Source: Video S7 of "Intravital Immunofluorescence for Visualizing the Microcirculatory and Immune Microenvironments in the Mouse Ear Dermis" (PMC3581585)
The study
The authors surgically expose the dorsal ear dermis of living, anaesthetised mice, label extracellular and cell-surface proteins with antibodies, and film cells, vessels and matrix with a wide-field fluorescence stereomicroscope.

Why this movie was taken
It is part of a test of whether antibody labelling of the chemokine CCL21 interferes with its function. Recombinant mouse CCL21 was applied to a delimited part of the dermis (50 ng/ml in the caption and methods, 50 µg/ml in the results), rinsed, and immunostained. Leukocytes are EGFP-expressing, bone marrow-derived; the tissue was stimulated with anaphylatoxins (serum activated with cobra venom factor). The related figure lists stains for CCL21 and collagen IV (basement membrane). The movie's colours, green and cyan, are not explained; which is leukocytes and which is a stain is unsure. Single panel, no optical sectioning. The printed clock runs from 4:05:59 to 7:04:49, about 2 min per frame (caption: 174 min). No scale bar.

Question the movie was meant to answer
How do leukocytes behave and move in dermis carrying an antibody-labelled zone of applied CCL21?

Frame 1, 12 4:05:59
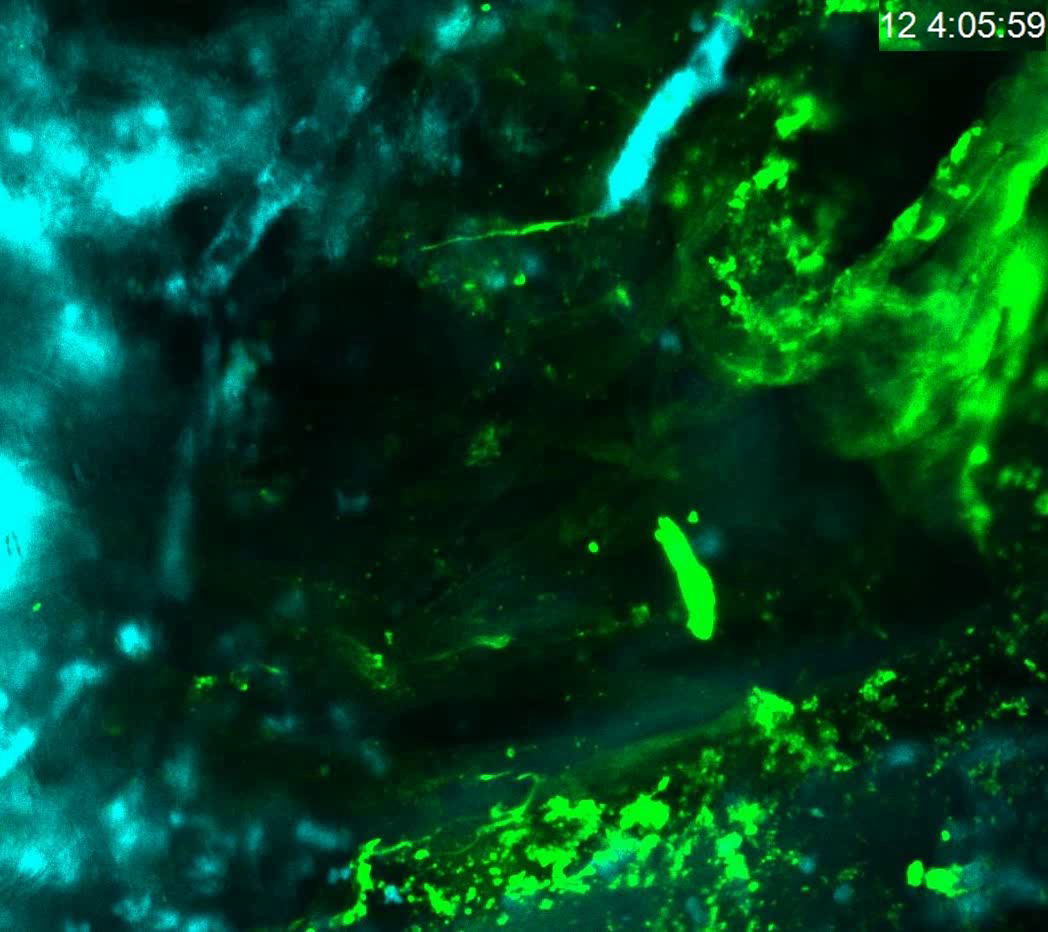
The system is living mouse ear dermis: a collagen-rich matrix threaded with blood vessels, lymphatics and nerves, through which leukocytes migrate. Lymphatic endothelium normally secretes CCL21, whose basic tail binds heparan and chondroitin sulfates and collagen IV in vitro (PMC7946817), so it can stay on matrix as an immobilised cue for CCR7-bearing dendritic cells and T cells. Here recombinant CCL21 was added to one zone and covered with antibody, while C3a and C5a in the activated serum should drive a separate, inflammatory recruitment, mainly of neutrophils and monocytes. The test is whether leukocytes still respond to the antibody-labelled chemokine, although a cell may instead be following C5a.

At the start the tissue is strongly uneven. One signal sits in granular clumps, a round granular deposit, fibrous bands, a short solid rod and a thin filament, which suits antibody-labelled protein held on matrix, probably CCL21 or collagen IV, though some compact clumps could be EGFP cells. The other forms diffuse patches and small rounded bodies, the latter roughly like leukocytes, blurred because out-of-focus depths add light. Its thick rod could be a vessel segment or a hair; the stained filament meeting the rod's end could be a matrix fibre or nerve. Between these, the dermis holds few bright bodies. A single frame cannot show migration, so motion and shape change will be the best evidence for which bodies are live leukocytes.

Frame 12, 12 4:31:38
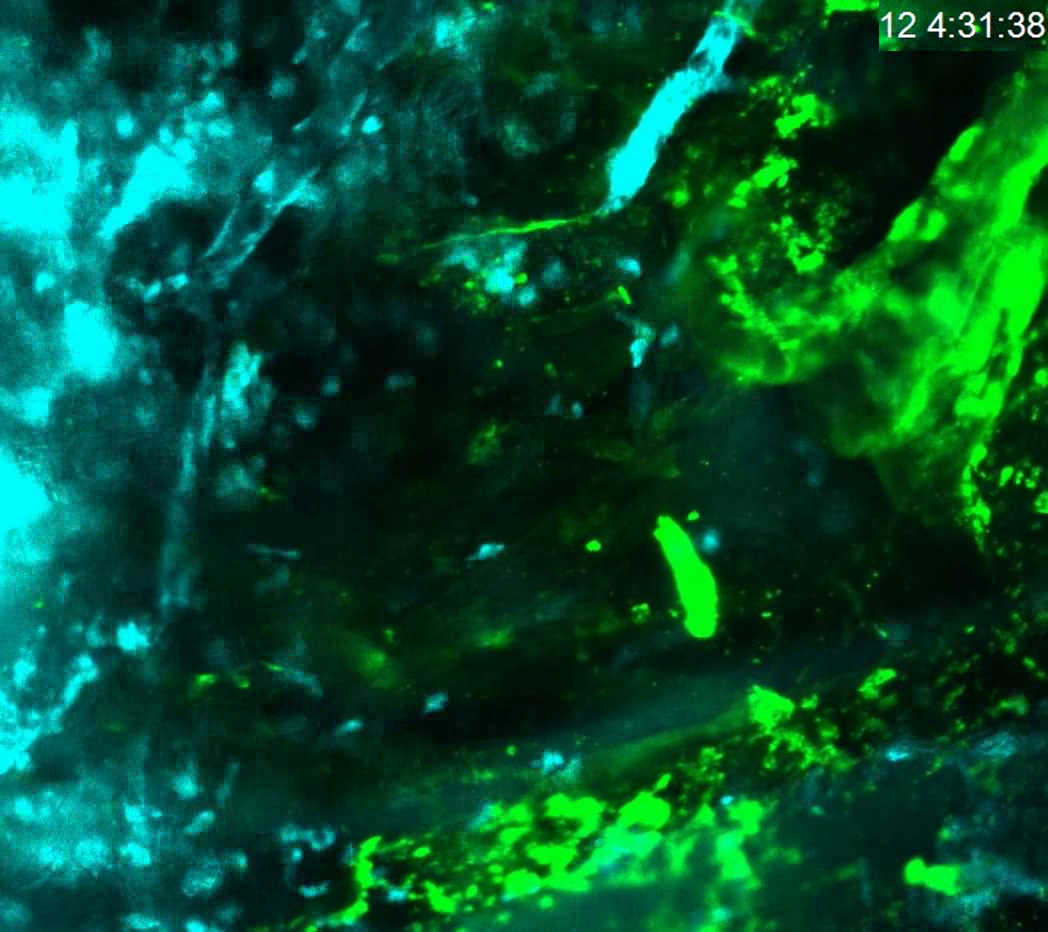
Leukocytes are entering the formerly sparse dermis and crawling through it. Small bodies appear there over these 26 minutes, some stretched and some rounded, and their positions and shapes change between frames while the granular clumps and bands stay in place. This supports the mobile signal being EGFP leukocytes and the fixed one stained protein, so the earlier idea that compact clumps could be EGFP cells is weaker. Slight refocusing also sharpens cells late in the interval, so not every new body is an arrival.

Several leukocytes collect at the small granular patch below the thin filament. One cell appears beside another patch midway at about 4:16, stays some ten minutes, then is replaced by a stretched body farther toward the thick rod at 4:30, probably the same cell leaving. Any capture by immobilised CCL21 is therefore selective, and the patches may not be CCL21.

Below the thick rod, leukocytes begin to gather along one line: a single body at 4:06 and 4:10, a faint tubular haze below it from 4:16, and a short file of cells by 4:30. They may be following or entering a narrow structure there. Beaded bodies line the two edges of a branching tube, probably leukocytes on or around a vessel wall. Anaphylatoxin-driven exit of neutrophils or monocytes would explain this spread, but no crossing is visible.

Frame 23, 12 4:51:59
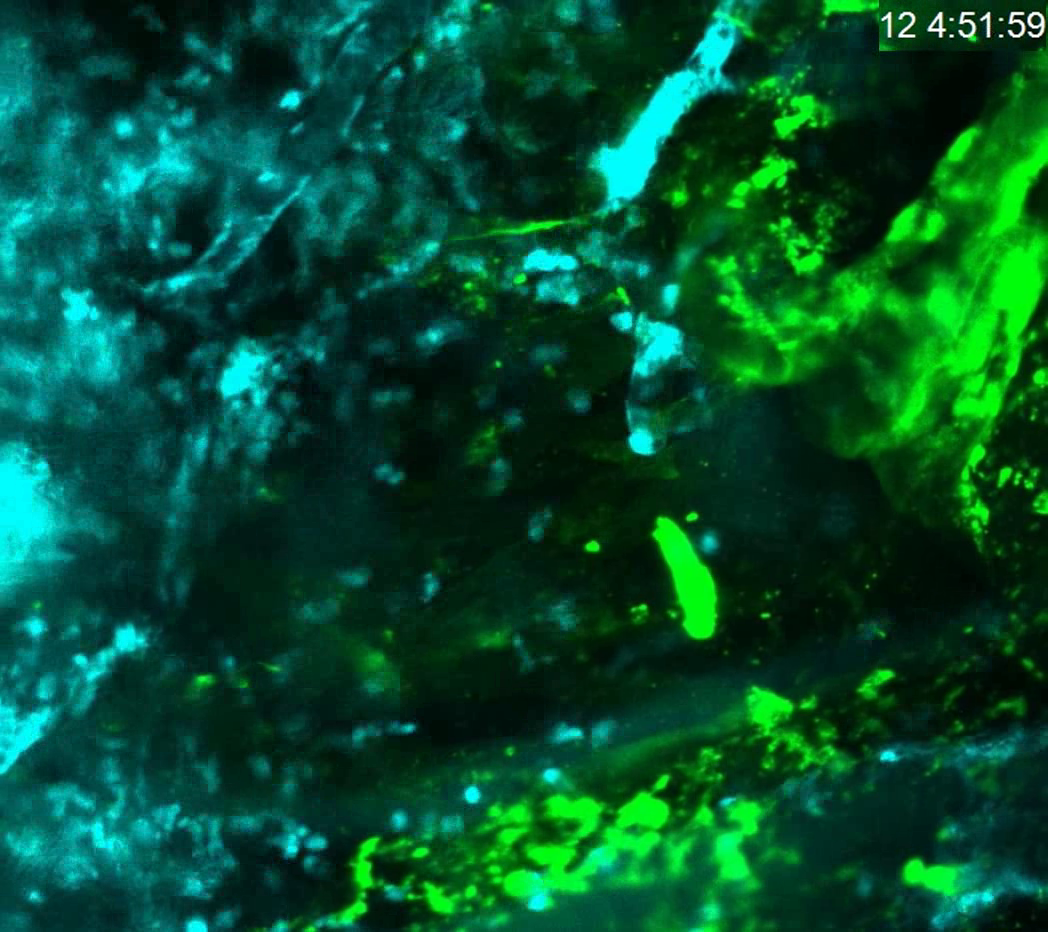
Leukocytes are now concentrating at particular sites instead of spreading evenly. Beside the branching tube, a group that was already loosely present becomes a dense cluster, its bright area nearly doubling from 4:32 to 4:42, and persists while cells around it keep changing position. This resembles neutrophil swarming, in which arriving cells release LTB4 and recruit more, but the cell type is unknown. A faint oval patch of granular stain lies under this cluster and does not move with the cells, so a matrix-held cue or the local structure carrying it could also hold them. Farther out, large cell-rich masses fragment and dim, probably as cells disperse, although a focus change could contribute.

Below the thick rod, leukocytes progressively outline a short tubular structure, with one rounded cell settling at its far end, and the rod's own tip gains a bulge. A vessel segment packed or coated with EGFP cells now seems likelier than a hair.

At the small granular patch, the cells rearrange and the brightest lie nearer the rod, so any hold there is loose. The larger stained areas keep their shape without clear mass accumulation, though their glare could hide cells.

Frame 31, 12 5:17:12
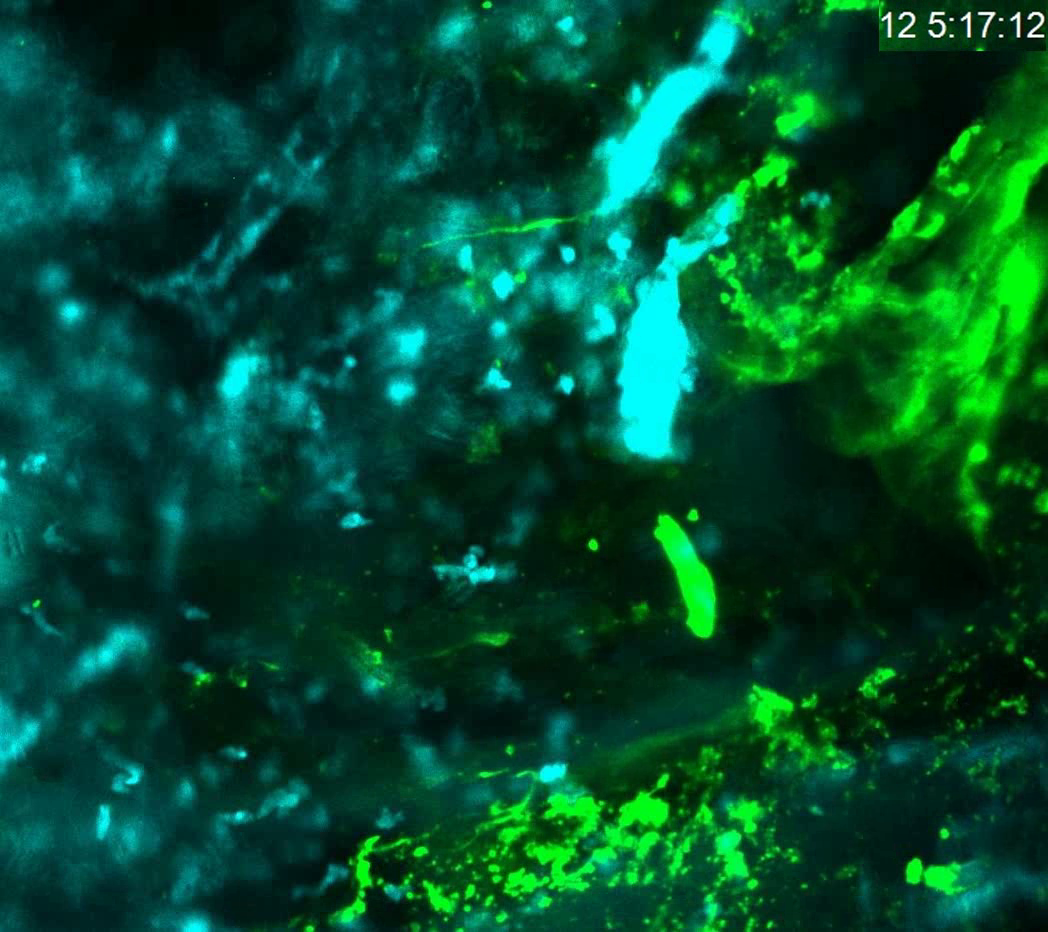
Leukocytes are packing into the short tube below the thick rod. Around 4:52 they only outlined it; they then beaded its sides and mostly filled it by 5:05, and by 5:12 it is a solid, saturated mass. The focus shifts between 5:05 and 5:12, so the last jump may be exaggerated, but filling had already begun. Such local build-up suggests feedback recruitment, as in neutrophil swarms elsewhere, or cells trapped in a confined space.

The tube also continues from its upper end as a narrower arm toward the neighbouring round granular deposit. That arm, faint and out of focus in earlier frames, brightens with cells by 5:05. A tube that is continuous at one end and blunt at the other weakens my preference for a through-flowing vessel and would suit a blind-ended lymphatic, although the sheath of a hair follicle is also possible.

Meanwhile more leukocytes crowd the dermis beside the tube. They gather around the small granular patch until about 5:05, then lie more scattered, so any attraction there remains transient. The first leukocytes also reach the short stained rod: one lies against its side at 4:58 and crosses its middle by 5:00, and weak cell signal remains on its upper part to 5:17. Accumulation is strongest in the tube, not on the large stained areas, which does not point to the stained protein alone as the cue.

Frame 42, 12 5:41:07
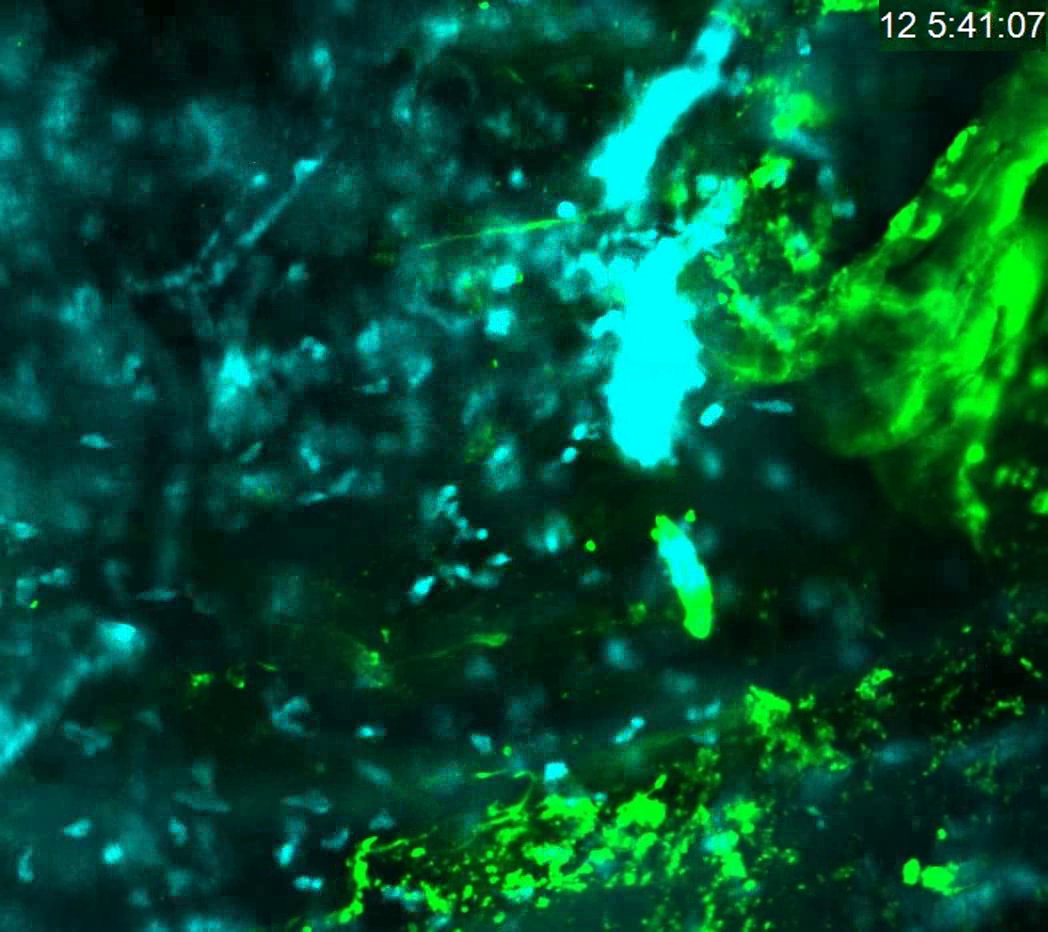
Leukocytes keep building up at the tube, but no longer only within its outline. The saturated mass is nearly half as wide again by 5:26 as at 5:17 and already carries lobes; cells join its upper end, and a band of cells nearly bridges to the thick rod by 5:41. Glare from saturation inflates the width, but the separate lobes are cells. This weakens simple trapping in a closed space and favours continued recruitment around the structure, perhaps through swarm-type LTB4 relay or C5a. Elongated cells also appear in the previously empty dermis beside and below the tube from about 5:33, either newly arriving or leaving the mass.

Leukocytes also begin to enter the round granular deposit on the tube's other side. Bodies lie among its granules from about 5:25, and signal covers a few per cent of its far half by 5:41.

On the short stained rod below, leukocyte signal strengthens from 5:25 and covers much of its upper two-thirds by 5:41. Individual cells sit at its edges, so cells may be adhering to its stained protein, and my earlier contrast between tube and stain needs softening, although overlap in depth could mimic contact. Farther away, a compact cell group seen at 5:33 has loosened by 5:41, so clustering there is reversible.

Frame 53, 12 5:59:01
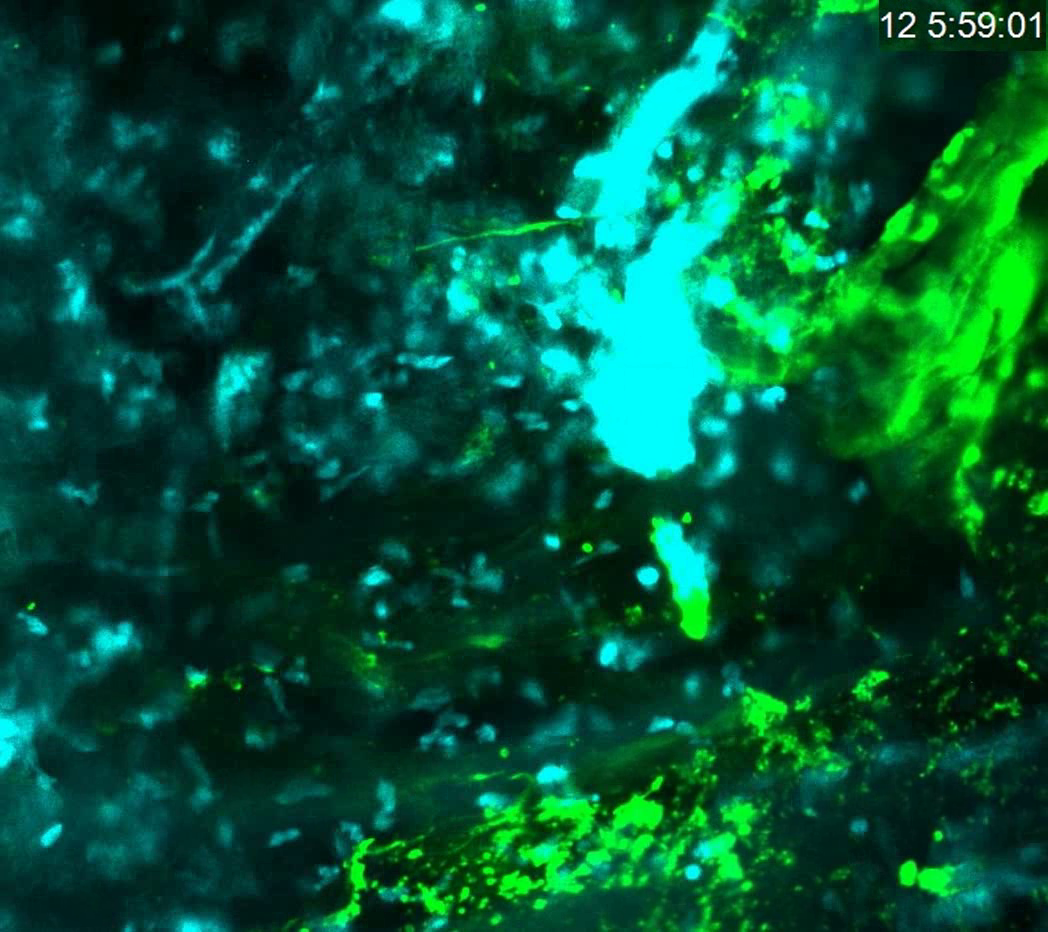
Leukocytes are expanding the aggregate at the tube while a smaller cluster beside it forms and breaks up. At the small granular patch, cells compact into a tight group by 5:47 to 5:49. By 5:52 they have loosened into separate bodies, and by 5:55 elongated cells fill the dermis between patch and tube, some touching the mass. The cells probably leave the patch for the larger aggregate, although new arrivals could contribute. In neutrophil swarms elsewhere, small clusters can dissolve into larger neighbours as the stronger LTB4 or chemokine signal wins; cell type here is still unknown.

The cell bridge to the thick rod thins by 5:49 and is rebuilt by 5:55, so it is a changing crowd, not a fixed structure. The tube mass also broadens toward its base, partly by glare.

More rounded cells also lie among the granular stain on the tube's other side from about 5:52. The short stained rod keeps its leukocyte signal, suggesting lasting contact or overlap in depth, while the large stained band still gathers few cells.

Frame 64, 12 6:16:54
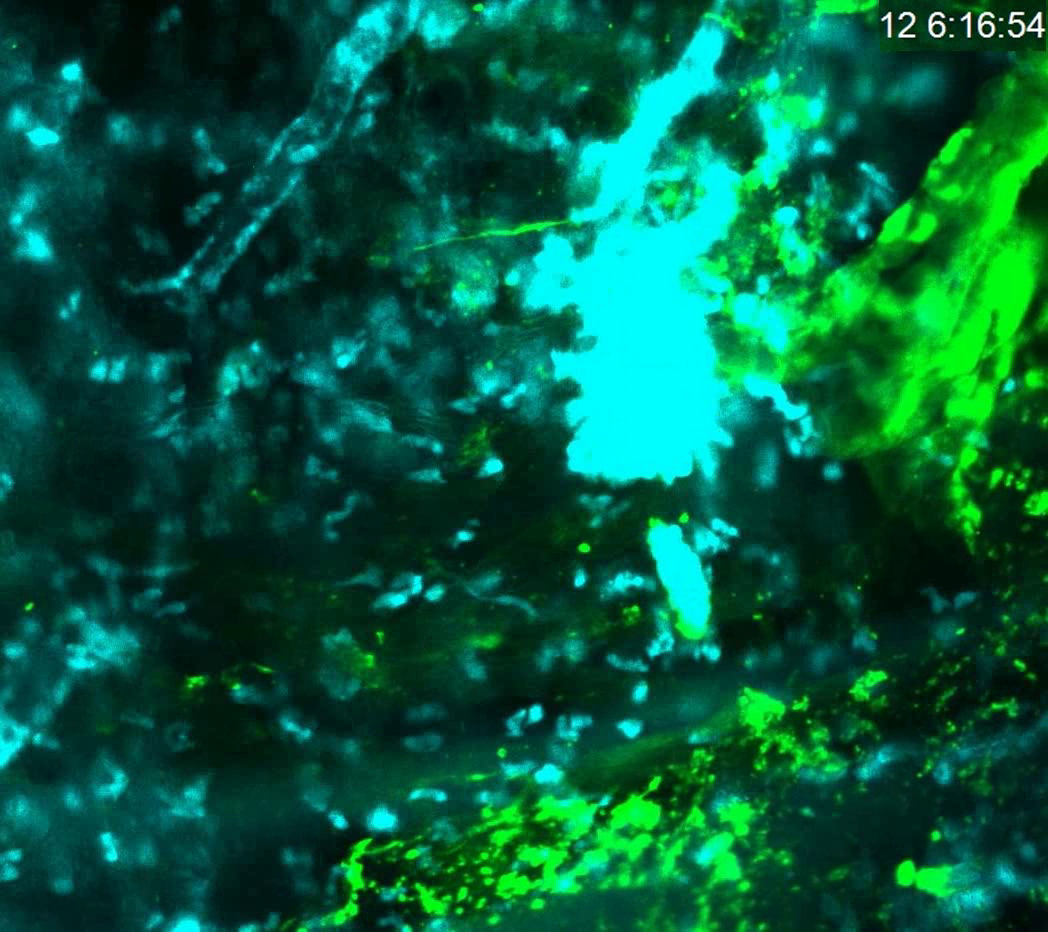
Leukocytes keep joining the aggregate from its flanks, and its outline now reads as packed individual cells. The crowd on its small-patch side first forms a lobe against the upper mass at about 6:05, then merges into it by 6:08 to 6:16, while the dermis between patch and mass thins out. This supports my earlier guess that patch-side cells feed the larger aggregate. The spiky edge at 6:16 is partly sharper focus, and cells there could be leaving as well as arriving. By then the mass is also continuous with the thick rod.

On the other flank, leukocytes invade the round granular deposit. Signal over the stain in its far half grows from about one-sixth at 5:59 to two-fifths by 6:17, and single cells can be seen lying on and between the granules, so this is not only glare from the mass. A chain of cells also reaches from that flank toward the large stained band, which itself stays nearly bare.

Leukocyte signal spreads down the short stained rod too, covering most of it by 6:16 with more cells around its lower end. That gradual coverage makes cell accumulation on the rod likelier than chance overlap, but saturation and depth still prevent proof. If the stain on rod and deposit is CCL21, antibody labelling has not stopped cells gathering there; C5a or swarm signals could equally draw them.

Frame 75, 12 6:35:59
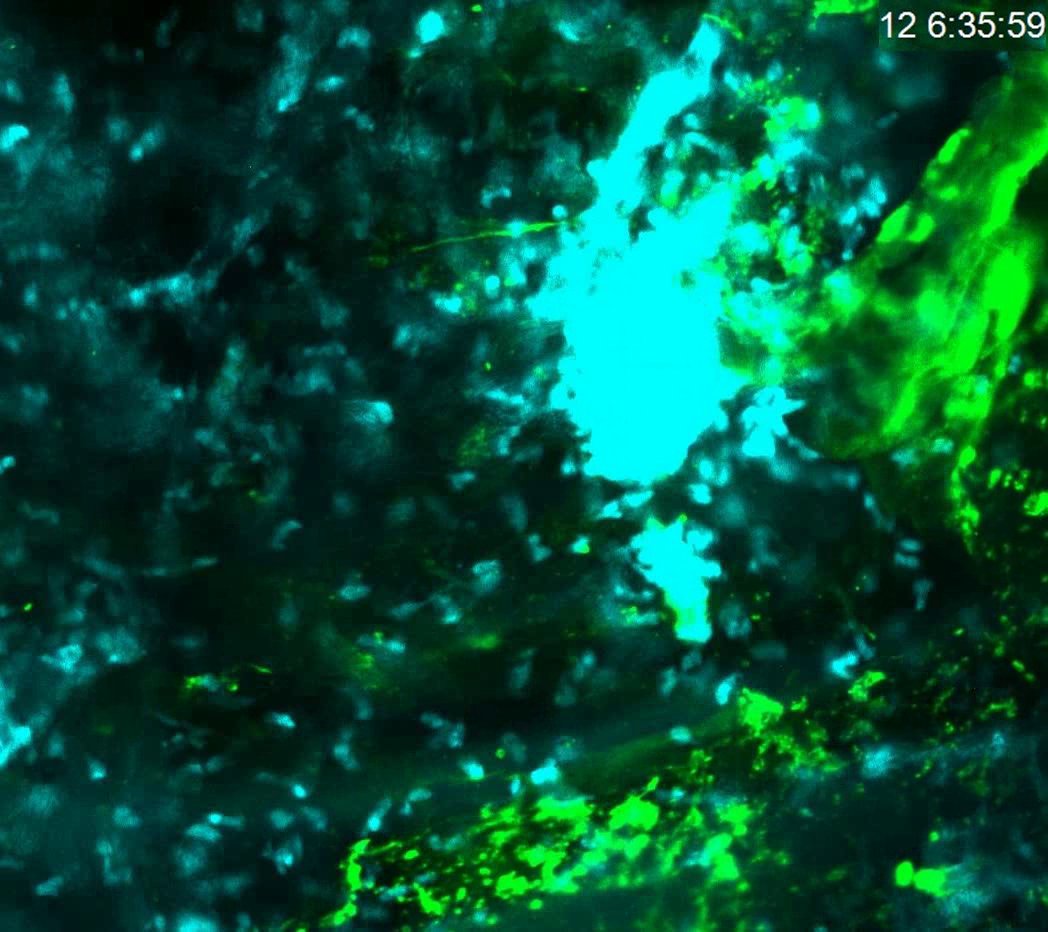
The main aggregate now seems to exchange cells at its edges more than it enlarges: its core keeps nearly the same outline, although saturation hides any further packing inside. On the small-patch side, leukocytes gather again, reach the mass as a chain of lobes by 6:25 and form a broad projection by 6:28, which breaks up by 6:32. This repeats the earlier merging, but the feeding is intermittent and some cells may leave. Growth could be slowing because, as in neutrophil swarms elsewhere, cells become desensitised to attractants.

New recruitment is clearer around the short stained rod. Its slim coat widens and turns lobed at the upper end, while more cells occupy the gap to the main mass. These protruding cells strengthen the case for true accumulation on the rod. Toward the large stained band, a chain of cells gives way to scattered cells, then a small spiky cluster by 6:36, yet the band itself still gathers few.

The branching tube's outline fades abruptly between 6:20 and 6:24, so a depth shift is likelier than its cells dispersing.

